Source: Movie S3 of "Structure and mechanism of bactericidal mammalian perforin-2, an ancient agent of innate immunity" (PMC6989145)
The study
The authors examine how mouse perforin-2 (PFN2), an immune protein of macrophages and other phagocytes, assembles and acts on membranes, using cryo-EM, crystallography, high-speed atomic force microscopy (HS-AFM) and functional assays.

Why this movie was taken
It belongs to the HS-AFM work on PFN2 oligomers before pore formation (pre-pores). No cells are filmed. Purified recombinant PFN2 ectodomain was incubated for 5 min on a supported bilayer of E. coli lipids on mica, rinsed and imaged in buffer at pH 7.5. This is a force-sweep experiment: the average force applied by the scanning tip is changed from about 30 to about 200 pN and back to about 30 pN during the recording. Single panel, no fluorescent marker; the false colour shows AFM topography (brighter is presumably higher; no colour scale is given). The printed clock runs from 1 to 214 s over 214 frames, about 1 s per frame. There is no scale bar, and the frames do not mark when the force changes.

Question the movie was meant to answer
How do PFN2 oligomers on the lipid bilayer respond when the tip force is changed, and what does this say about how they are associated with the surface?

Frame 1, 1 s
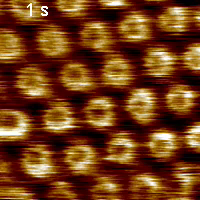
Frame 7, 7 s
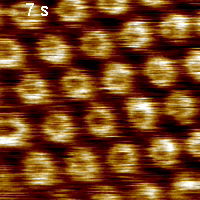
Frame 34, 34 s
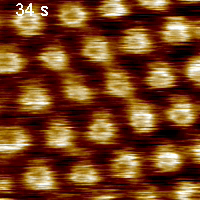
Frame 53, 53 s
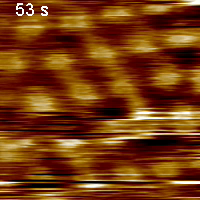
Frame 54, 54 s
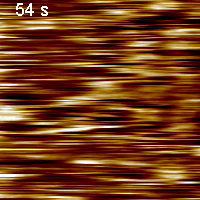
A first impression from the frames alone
Re-formed array has a different lattice orientation from the original. Seen: before clearance, rows of PFN2 rings climb clearly toward one side, and this tilt is unchanged from 1 to 49 s. From about 116 s the well-packed rows run nearly level along the fast-scan direction, with similar centre spacing, and stay so to the end. By eye the rotation is roughly ten degrees. Uniform drift shears or stretches an AFM image but should not level a tilted row without strongly changing the row spacing. Inference: the sheet was truly unpacked and packed again, or a different domain slid into view, so rings did not just vanish and reappear in place. The scan direction or the scan margins may template the new rows.

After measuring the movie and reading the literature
Swept-away protein rings return in a disordered patch
In one recording, after an AFM tip pushed a neat sheet of immune-protein rings out of view, the rings came back looser and less orderly, with the left half turned by 7-8 degrees and the right half variable; one field cannot show whether the sheet was rebuilt or a different patch moved in.

Perforin-2 pre-pores are 24-nm rings that pack like coins on a bilayer. In Movie S3 the AFM tip presses harder, the rings are lost from view, and they return when force falls. The first reader saw the returned rows at another angle. This is one force cycle in one field of about twenty rings, and the tests that would settle the cause (repeated cycles, a landmark through the gap, a scan-angle record) cannot be run.

In the left, better-packed part the change is real. Lattice rotation is +6.4 +/- 0.6 degrees in frames 1-50 and -1.2 +/- 0.8 in frames 116-214; 99 of 99 later frames lie below all 50 earlier ones. Synthetic turns were recovered. All three lattice directions shift the same way, and drift alone leaves a 9-10 pixel misfit.

It is not a turn of the whole array. Before clearance seven overlapping sub-windows agreed within 5.7-7.8 degrees; afterwards they spread from -12.8 to +7.9. The right half read about -10 degrees early and +5 late, close to its original +7, though its fits are weak. Spacing rose about 4%, and vacancies, arcs, bent rows and a rearrangement near 165-175 s appear. The better description is loss of a single orientation, not a new one. 'Level' holds only roughly, and only on the left.

The likeliest cause is that the mobile sheet was dispersed or pushed aside and rings packed again, perhaps against a neighbouring grain. Residual signal at the margins during clearing is consistent with rings held there, but could be tip streaking. The main rival is that a border region of the sheet slid in: Movie S2 shows two grains in one field, Movie S4's fitted orientation changes as its field drifts, with drift shear contributing, and the authors place arcs at patch borders. Nothing is resolved from 54 to about 106 s, so the two cannot be separated. A scan-angle change would turn every region alike, which is not seen late on. Templating by the scan axis is not supported: right-half rows run from -13 to +16 degrees, and scanned S2 grains are not aligned.

Fig. 3D prints both states without mentioning orientation; the text and legend report diffusion and redistribution. Rearranging lattices on bilayers are known for DNA origami. What remains new is a small measured detail that fits the authors' mobility claim.

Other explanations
A. A different or border region of the sheet slid into view (about 30%). For: S2 has two grains in one field; S4's fitted orientation changes as its field drifts; the paper places arcs at patch borders, and arcs now appear. Against: drift is about 18 px in 52 frames before and small after; displacement in 54-106 s cannot be measured. Simple bending of the original sheet gets no support: left and right agreed before (6.5 and 7.1 deg).
B. Unrecorded scan-angle, offset or scan-direction change (about 8%). For: Methods give no scan-angle record. Against: a pure scan-angle change would turn all regions alike and not loosen the array, but the late right half is at +5; the mirrored original predicts 171/113/55 deg, seen 176-178/60-63/118-119.
C. Drift distortion (under 3%): a check residual; a check drift.
D. Fast-scan axis templates the rows (about 3%). For: left rows lie within about 4 deg of it. Against: by inference about 13% chance for any hexagonal lattice; right-half row angles run from -13 to +16 deg; S2 grains under scanning are at +10 and -25.
E. Noise or by-eye error for the left half (under 1%): 99 of 99 frames separated.

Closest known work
Nearest: PMC6989145 (source, opened): same movie, clearing, recovery and patchy hexagonal packing. New beyond it: only the before/after numbers (left-half turn, +4% spacing, loss of a single orientation) in one recording.
PMC9268156 (opened, keyword passages): DNA-origami lattices on bilayers rearrange at lattice boundaries into uniform orientation and repair defects under HS-AFM. Same kind of mobile, grain-forming array; different material; no tip clearing in the passages read.
PMC9418332 (opened, keyword passages): PFN2 HS-AFM follow-up, hexagonally packed pre-pores; acid transition; no force sweep or orientation result in those passages.
PMC5799215 (opened, keyword passages): AFM scanning orients SDS ribbons on graphene; precedent for scan-biased alignment, different system, 291 experiments.
PMC9778525 (not opened; abstract only): annexin V 2D crystals, loosely related.

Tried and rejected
Whole-array rotation: rejected by the sub-window test. Drift shear/stretch: rejected. Mirror image from reversed slow scan: angles do not match. Estimator bias: synthetic turns recovered. Gradual bending across the original sheet: not present in the fits, although looser autocorrelation peaks gave right-half row angles of 11-15 deg against 8-10 on the left. Row bonds from detected centres: only 4-9 per half, mean from -15 to +13.5 deg, affected by wide edge rings; they do not give a clean before/after split and were not used for the headline. S4 as a clean no-sweep control: rejected, drift shears it. Checks (no output) and 18 (error) were repeated as 15 and 20.

